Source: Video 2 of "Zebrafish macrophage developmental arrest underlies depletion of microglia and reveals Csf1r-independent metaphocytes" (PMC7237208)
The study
The authors use live imaging, RNA sequencing and lineage tracing to ask what the receptor Csf1r does in zebrafish macrophage development. They compare control fish with fish lacking both copies of the gene, csf1ra and csf1rb (csf1rDM).

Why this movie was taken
It is part of the description of embryonic macrophages in living embryos. Left panel: control, labelled "wildtype control". Right panel: csf1rDM, labelled "csf1r mutant". Green is GFP from the mpeg1:GFP reporter, which marks macrophages; grey is the transmitted-light view of the embryo. Embryos were sedated and held in low-melting agarose, treated with PTU to limit pigment, and imaged by confocal microscopy with a 20x water-dipping lens. The recording covers about 56 to 72 h post fertilization; the printed clock runs from 0 to 912 min. Frame interval is not stated. Scale bar 100 µm.

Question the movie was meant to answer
Where are the mpeg1:GFP cells, and how do they move and behave over this period, in embryos with and without Csf1r?

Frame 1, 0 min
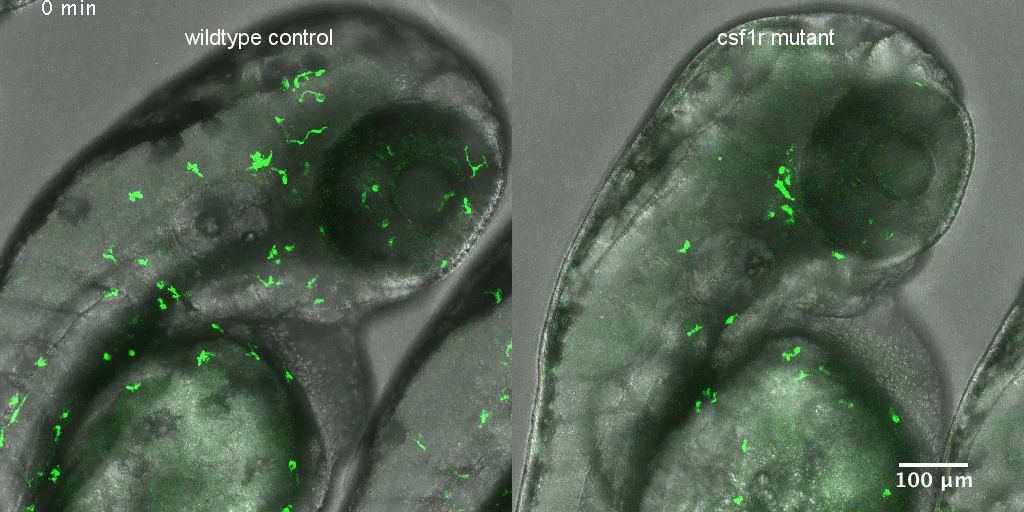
Embryonic macrophages are populating the head of a zebrafish about 56 h old, seen from the side with eye, ear vesicle, heart region and yolk in view. From other work, this first wave arises in anterior mesoderm, spreads over the yolk, then enters the head, where some cells settle in brain, retina and skin, patrolling and engulfing dying cells. Csf1r, a receptor tyrosine kinase on macrophages, binds Il34 and Csf1, which can support survival, division and migration. Zebrafish carry two copies, so losing both tests which of these steps need the receptor.

In the control, macrophages already occupy many sites: over the midbrain and eye, around the ear, along the jaw and on the yolk. Some extend long or branched processes, as probing cells do, while a few near the yolk are rounded. The mutant also has mpeg1:GFP-positive cells, so macrophages can form and switch on this reporter without Csf1r. The deficit is regional: its head shows roughly 5 separate bodies against about 25 in the control, whereas the yolk in view carries about ten in each. The mutant head cells are mostly compact and gathered behind the eye, with the upper head and eye nearly empty. Poor dispersal from the yolk, or less division or survival after leaving it, could each explain this, and one frame cannot separate them. Nor can it show whether cells over the brain and eye lie within those tissues or in the skin above.

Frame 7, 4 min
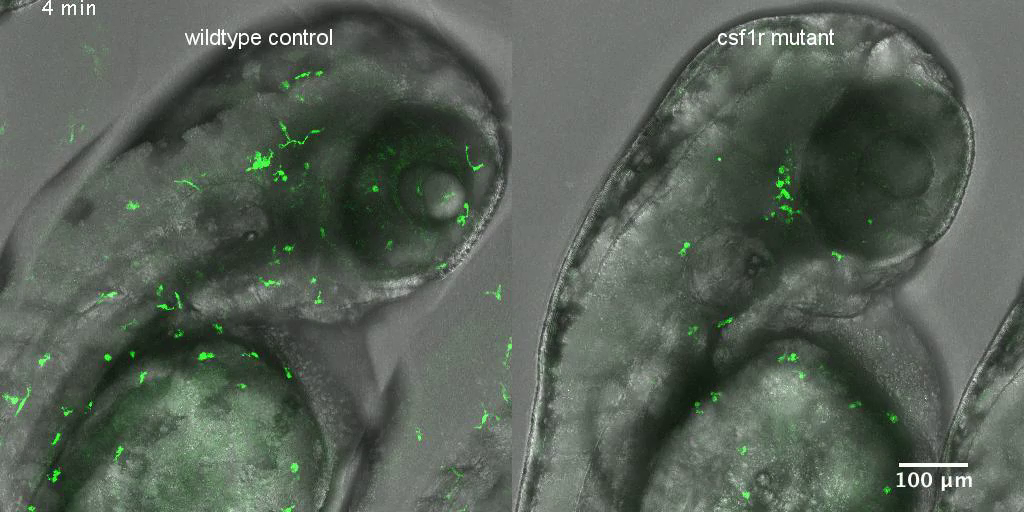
Control macrophages are reshaping within minutes while mostly staying in their local territory, consistent with actin-driven probing of surrounding tissue. Over the midbrain, one elongated cell now has a forked outline. Between midbrain and ear, a compact cell seems to have been replaced by a thin, stretched one about a cell length away, probably the same cell crawling. The large macrophage behind the eye and the curved one at its front edge hold position, so at this speed patrolling is mainly local. Yolk cells remain compact and shift little.

Mutant macrophages also change shape: the group behind the eye now looks more broken up and rounded, and a cell near the yolk has elongated. Shape change therefore does not require Csf1r, but none of these cells has clearly left for the empty upper head. Four minutes is too short to judge dispersal. The control's imaging depth apparently changed, bringing the lens into focus, so cells appearing or vanishing there cannot be counted as arrivals or losses.

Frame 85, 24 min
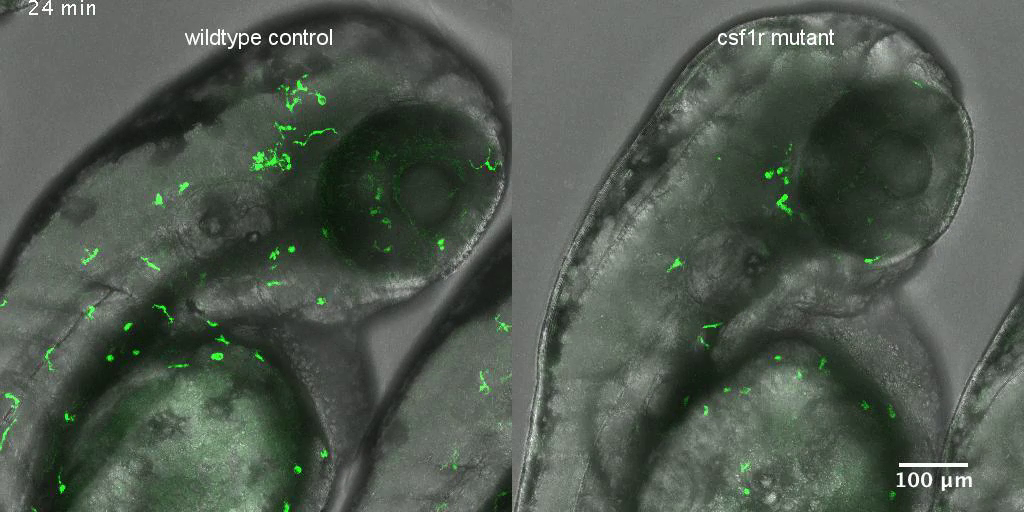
Csf1r-deficient macrophages can crawl as well as change shape. In the mutant, one cell under the eye stretches out and advances about 50 µm forward along the eye's lower margin, roughly 3 µm/min if this is one cell. Cells near the ear and yolk elongate and shift less, and the group behind the eye loosens into separate compact cells. Yet the upper head stays nearly empty, so lack of basic motility is unlikely to explain it. Poor guidance or entry, or too few cells, remain possible.

Control macrophages show two behaviours, and outlines drawn into the movie at 8 min name them: "branched" for the forked midbrain cell and the front-of-eye cell, "amoeboid" for two compact cells toward the ear. Branched cells hold their territory while swapping processes: the midbrain cell becomes a long strand, and the front-of-eye cell spreads new arms. The amoeboid cells wander tens of micrometres. In the mutant, every outlined cell, behind the eye, by the ear and near the yolk, is labelled amoeboid, so the control's many-armed surveying form is not picked out there. The large control cell behind the eye abuts or overlaps a neighbour; its loops could be folded protrusions or engulfed material. Focus has shifted again, so the fuller midbrain group may not mean new arrivals.

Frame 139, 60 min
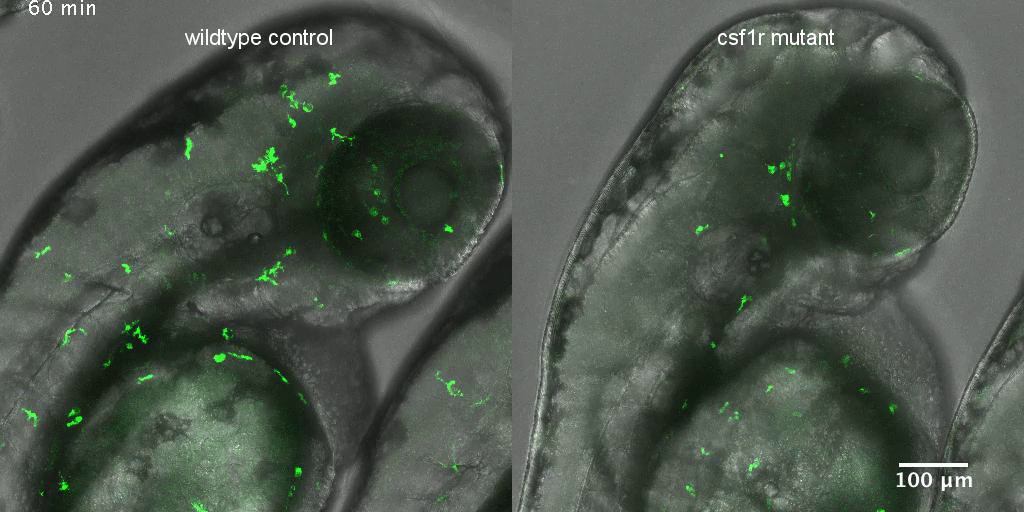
Mutant macrophages keep crawling, which further weakens a simple loss of motility. One cell by the yolk stretches into a thin strand, then shortens farther toward the head, and another follows the ear vesicle's rim; each ends roughly 60 µm from its start after 36 min, nearly 2 µm/min. The cell under the eye also goes on forward along the margin. The group behind the eye barely moves, and above it sits only one small round body that does not move at all and may not be a whole cell, so the upper head remains sparsely occupied.

In control, two neighbours near the ear part ways: one climbs dorsally about 40 µm in 12 min, pauses, then advances again, while the other moves toward the ear and fades, probably leaving focus. The large cell behind the eye holds its place. Yolk-edge macrophages, compact earlier, stretch along the margin in a line almost 100 µm long, probably more than one cell, then shorten; a rounded neighbour stays put. Macrophages thus seem to switch between resting and crawling. Cells also converge under the jaw and between head and yolk, but no shared target is visible.

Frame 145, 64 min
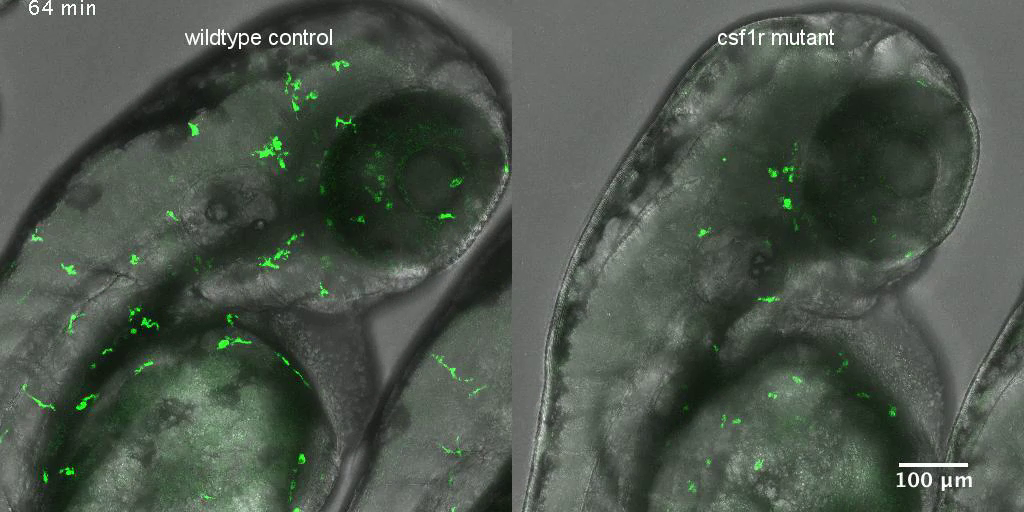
Macrophages in both fish keep remodelling over these 4 min without clearly redistributing. The control head has shifted about 10-20 µm, carrying its cells along, so only movement relative to tissue counts. By that measure, the large cell or pair behind the eye stays put while the lower cell's thin tail shortens, consistent with process retraction. The dorsally climbing cell near the ear rounds up as it advances roughly 20 µm, showing that an elongated shape is not required throughout its migration. Along the yolk, a rounded macrophage now appears to touch its stretched neighbour, while thin cells farther along form a nearly continuous line, possibly confined along a tissue surface.

In the mutant, a cell below the ear probably turns and stretches toward the jaw, its centre moving about 35 µm. If it is one cell, Csf1r is not needed for this brief fast step. The cells behind the eye remain clustered, and the upper head stays sparse. The brighter jaw cell in the control could reflect focus.

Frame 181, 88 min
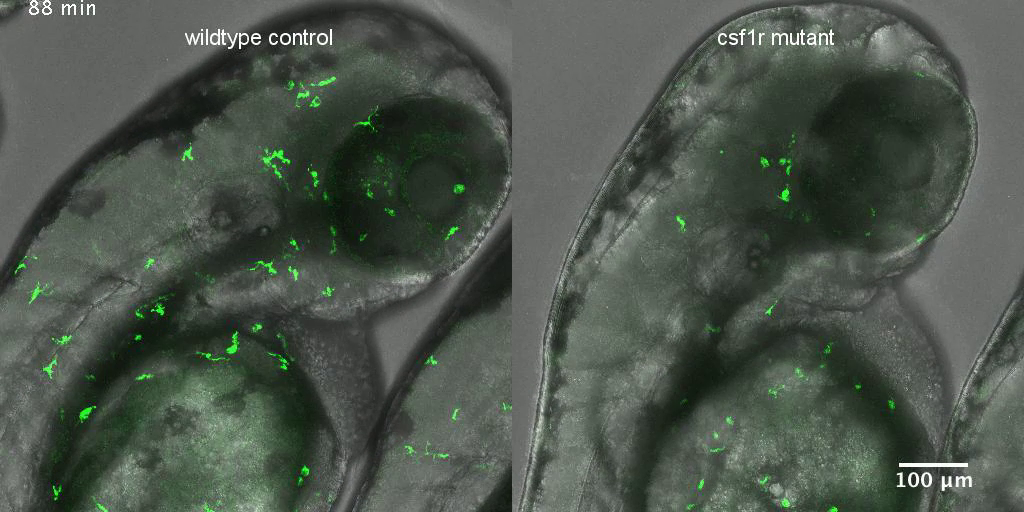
Control macrophages that had crowded together are separating, showing that some contacts are temporary. Behind the eye, the large mass sends a lobe toward the eye from 72 min; by 80 min it is a distinct body moving away while branched cells stay behind. The earlier "large cell" was therefore probably at least two overlapping cells, although division cannot be excluded. The cluster below the ear also loosens, whereas at the yolk a cell descends and joins or overlaps its neighbour.

Individual runs start and reverse. The cell that had climbed dorsally near the ear stops at about 68 min and crawls back down about 40 µm by 88 min, lengthening, contracting and branching on the way, so its climb was an excursion rather than steady dorsal migration. A cell behind the ear crawls about 35 µm tailward between 72 and 84 min, then can no longer be told from its neighbours. Both fit bursts of migration without fixed direction.

In the mutant, the cell beside the ear rounds, re-extends and moves about 30 µm tailward relative to the tissue, while the jaw cell reorients and turns back. The eye-side group barely moves and the upper head stays sparse: single cells remain motile, but no redistribution follows yet.

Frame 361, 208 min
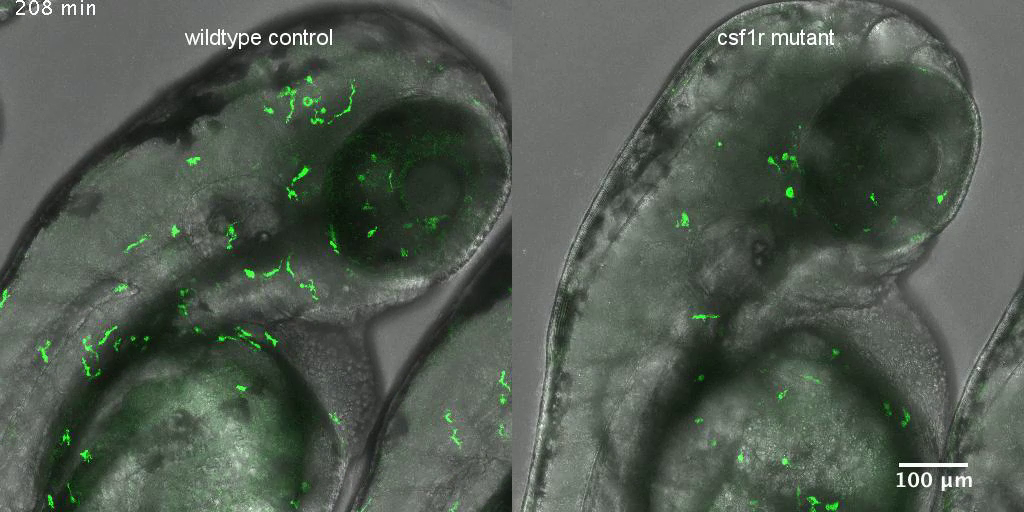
Control macrophages combine long-range travel with stays at particular sites, so patrol territories are not fixed. One cell leaves the group behind the eye, reaches the ear vesicle and then remains over it from about 168 min, still reshaping. Two cells above and behind the ear approach each other by 128 min, then part to about 100 µm, probably after brief contact or mutual sensing. Jaw cells line up end to end and separate again; yolk cells spread from a loose cluster along the margin. Neither gathering lasts, which argues against a sustained attractant source.

In the mutant, an elongated cell between head and yolk moves about 50-60 µm tailward from 128 to 168 min, then reverses partway: it is motile but gains little net distance. A second macrophage comes into view at the eye's front lower rim at 148-152 min, ahead of the lower-margin cell, which is still present, and climbs about 25 µm over the front of the eye by 168 min, where it stays. It probably rounded the rim from out of view, so reaching this region does not strictly require Csf1r; its depth is unknown. The eye-side group stays put and the midbrain remains nearly empty, leaving too few cells or poor guidance possible.

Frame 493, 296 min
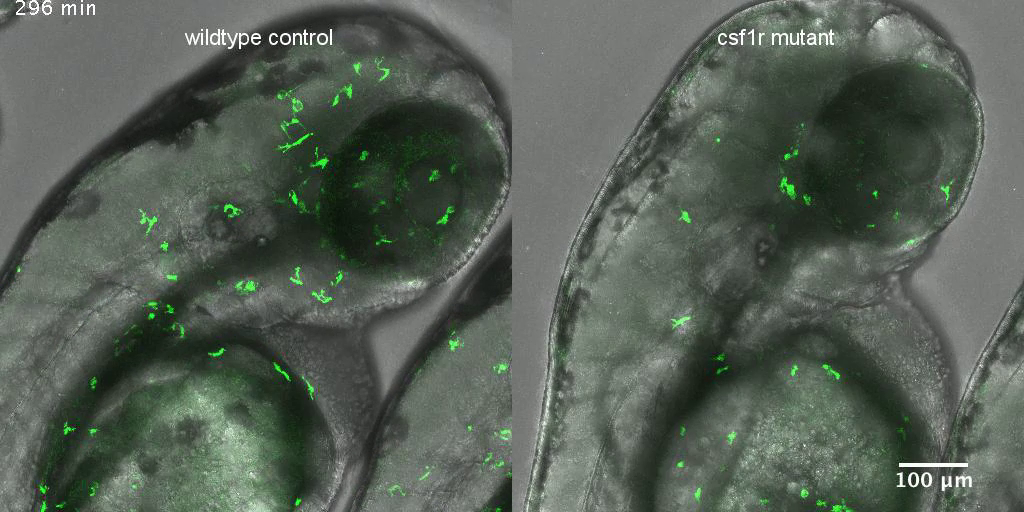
Control macrophages spread out and become more branched, so the upper head is covered by about ten spaced cells rather than one cluster. From about 252 min, cells form a loose band from the midbrain to behind the eye, and others lie farther forward by 296 min. Rearrangement, arrivals from below or changing depth could all contribute. The ear macrophage stays for the whole interval, stretching, then folding back. Under the jaw, a compact cell widens by 280 min and shows dark gaps, which could be engulfed material or folded protrusions. Both suggest sampling at one site.

In the mutant, the eye-side macrophages string out along the back of the eye and their lowest member enlarges and splits in outline, with division or separating neighbours both possible. The elongated cell between head and yolk drifts about 35 µm tailward, near 0.4 µm/min, and ends forked; the front-of-eye cell also forks in place. Short forks therefore do not require Csf1r, but neither cell builds the several long arms of the control's surveying cells. Over the lower eye, two or three small bodies, faint and nearly still since the start, become brighter, so changed depth or reporter level is likelier than arrival. The midbrain remains almost empty, so the main contrast is still number and distribution.

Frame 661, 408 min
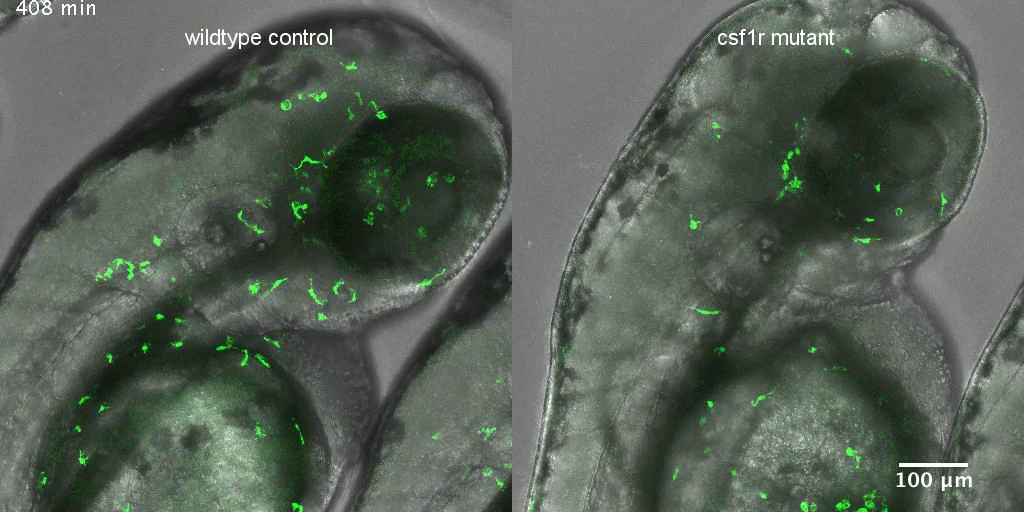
A Csf1r-deficient macrophage now leaves the group behind the eye and crosses into the nearly empty upper head. A thin cell emerges beside the group at 344-348 min and crawls about 120 µm toward the back of the head by 392 min, close to 3 µm/min, passing the small immobile body there before it turns back. Entry to this region is therefore possible without Csf1r, but the cell comes alone. The elongated cell between head and yolk probably moves about 90 µm forward by 332 min, then largely returns, and another slides about 65 µm back along the eye's lower margin: quick movement with little persistence. Meanwhile mutant macrophages crowd on the lowest part of the yolk in view, where their signal roughly doubles, through gathering, division or entry from outside the view.

Control macrophages gather and disperse locally while individual cells keep their posts. Cells between head and yolk draw together by 332-352 min, then spread, and by 408 min several lie along the top of the yolk. Behind the ear, scattered macrophages end in a chain about 70 µm long. A local attractant such as dying cells could cause this, but no target is visible. The ear macrophage remains and stretches. Separate cells in the upper head fall from about ten to six, by leaving or by changing depth. One rounded midbrain cell keeps a dark centre through much of the interval, which fits a large vacuole better than a passing fold, though its contents are unlabelled.

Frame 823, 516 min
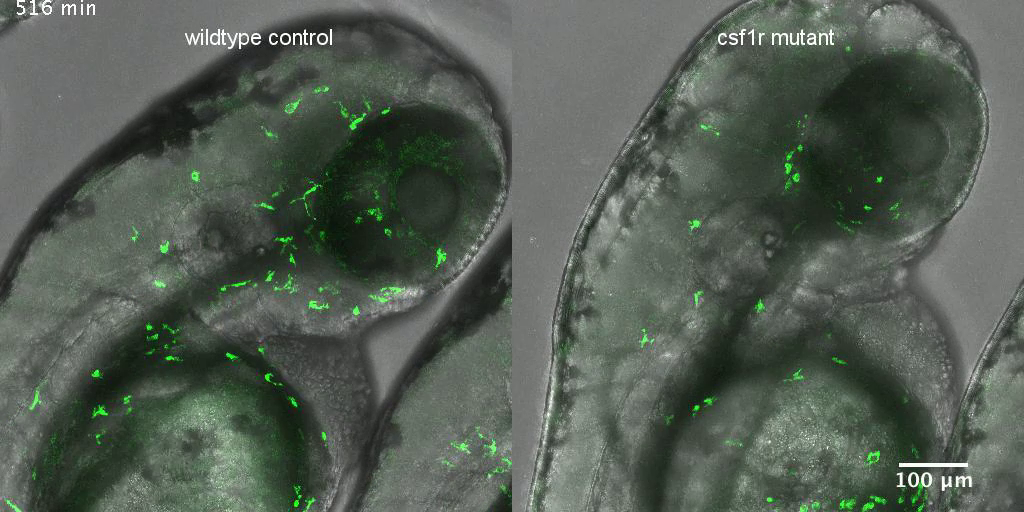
Control macrophages give up even long-held posts and regroup elsewhere. The ear macrophage shifts to the ear's front edge by 424 min, crawls forward from 428 min and meets the branched macrophage at the rear of the eye by 436-440 min, so a stay of hours ends in a visible departure and contact rather than loss of the cell. The chain behind the ear breaks up within 16-36 min. On the yolk, a large open mass of stretched cells at 460 min separates by 516 min, while compact cells regroup between head and yolk. One jaw cell stays round from about 444 to 496 min while its neighbours reshape; a resting or feeding state fits better than mitosis, usually shorter.

In the mutant, the macrophage that entered the upper head shuttles: it crawls about 70 µm back toward the eye-side group by 452-460 min, then returns by 480 min, passing a small body that stays still. The strand between head and yolk is joined by a second body at about 460 min, and the two later separate; division or an arriving neighbour could explain this. The crowd on the lowest visible part of the yolk grows further by 460 min. The eye-side group remains, and the midbrain is still sparse.

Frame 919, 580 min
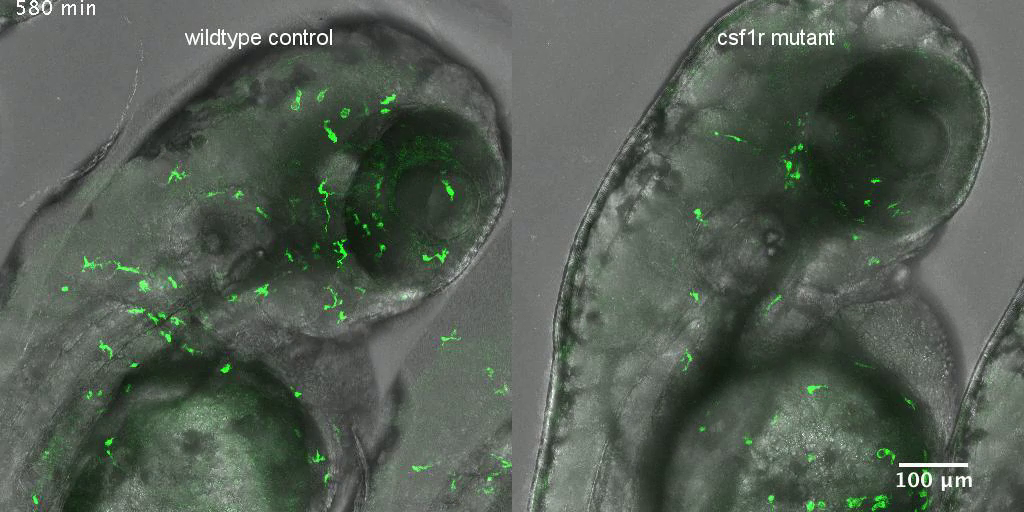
Control macrophages behind and in front of the eye survey from semi-fixed posts, while those around the jaw and ear reorganise. The branched cell at the rear of the eye stays put but swaps arms throughout, becoming cross-shaped by 548-556 min and then extending a long process toward the jaw, as expected of actin-driven tissue sampling. Jaw cells stretch into a line under the eye at 524 min, then separate and branch. Behind the ear, macrophages again form an elongated chain by 580 min, so such gatherings recur; local cues are possible but unseen. The control head and focus shift from 568 min, so the cell now over the lens need not be a new arrival.

In the mutant, a cell behind the ear region branches at 536 min, then crawls about 70 µm toward the yolk by 580 min, roughly 1.5 µm/min: a persistent run without Csf1r. The upper-head macrophage slides about 55 µm toward the eye by 532 min, then moves to and fro over a few tens of micrometres beside the still body there, while the eye-side group stays clustered. The midbrain remains sparse, so moving cells still do not fill it.

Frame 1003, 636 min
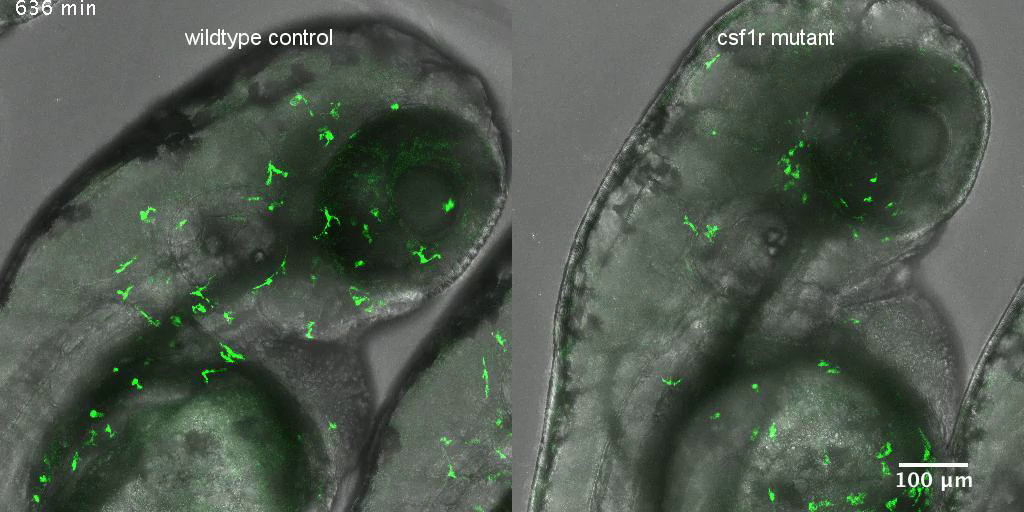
Macrophages in both fish make directed runs between stays. In the control, the chain behind the ear breaks up again by 596-608 min, and one of its cells probably climbs about 75 µm toward the back of the head by 636 min, nearly 3 µm/min. The branched cell above it had already moved off to the dorsal edge. The eye-rear macrophage keeps its post and swaps arms; a strand reaching dorsally from it at 608 min is followed by a separate cell there, which moves slightly and branches. That cell was probably a touching neighbour, though division cannot be excluded. Few cells, about three, now lie over the upper head itself.

In the mutant, the macrophage that had shuttled in the upper head leaves. From 584 min it climbs about 95 µm to the dorsal head edge by 612 min, over 3 µm/min, dims, and is probably the cell that then moves forward along that edge to 636 min, in skin or deeper tissue unknown. Another cell, below the ear, climbs roughly 100 µm, mostly after 596 min, and ends beside a neighbour at the ear. Runs as fast as the control's therefore do not require Csf1r. The eye-side group stays and the midbrain empties again except for the still body: the few cells that enter do not settle, which poor retention or too few cells could explain.

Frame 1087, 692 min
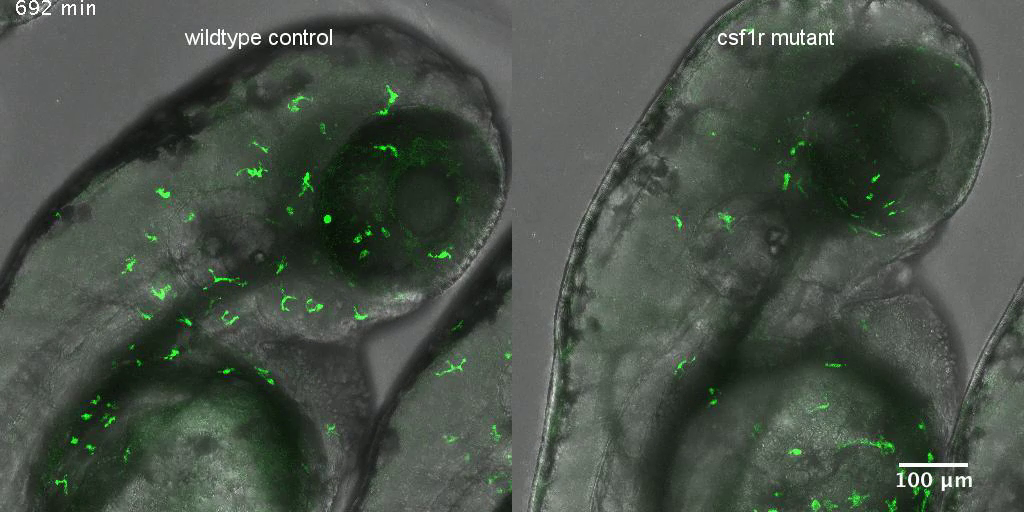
The control macrophage at the rear of the eye gives up its surveying shape and rounds up, possibly to divide. It is still cross-shaped at 636-652 min, withdraws its arms by 664 min, becomes a teardrop at 672 min and is a smooth, bright sphere at 680 and 692 min, still at its post. Mitotic rounding would fit, but no daughters are visible yet, so a stressed or dying cell remains possible.

Other control macrophages keep making short contacts. Elongated cells below the ear line up into a strand about 110 µm long at 664 min and separate by 672 min. Jaw cells crowd together, then spread out, two of them ending curled into open loops, which could be cells wrapping around debris or just folded protrusions.

In the mutant, the long-stable eye-side group thins to a few cells, through departure, loss or focus. The two ear cells part from about 30 to 70 µm, so motility persists, yet the midbrain stays sparse.

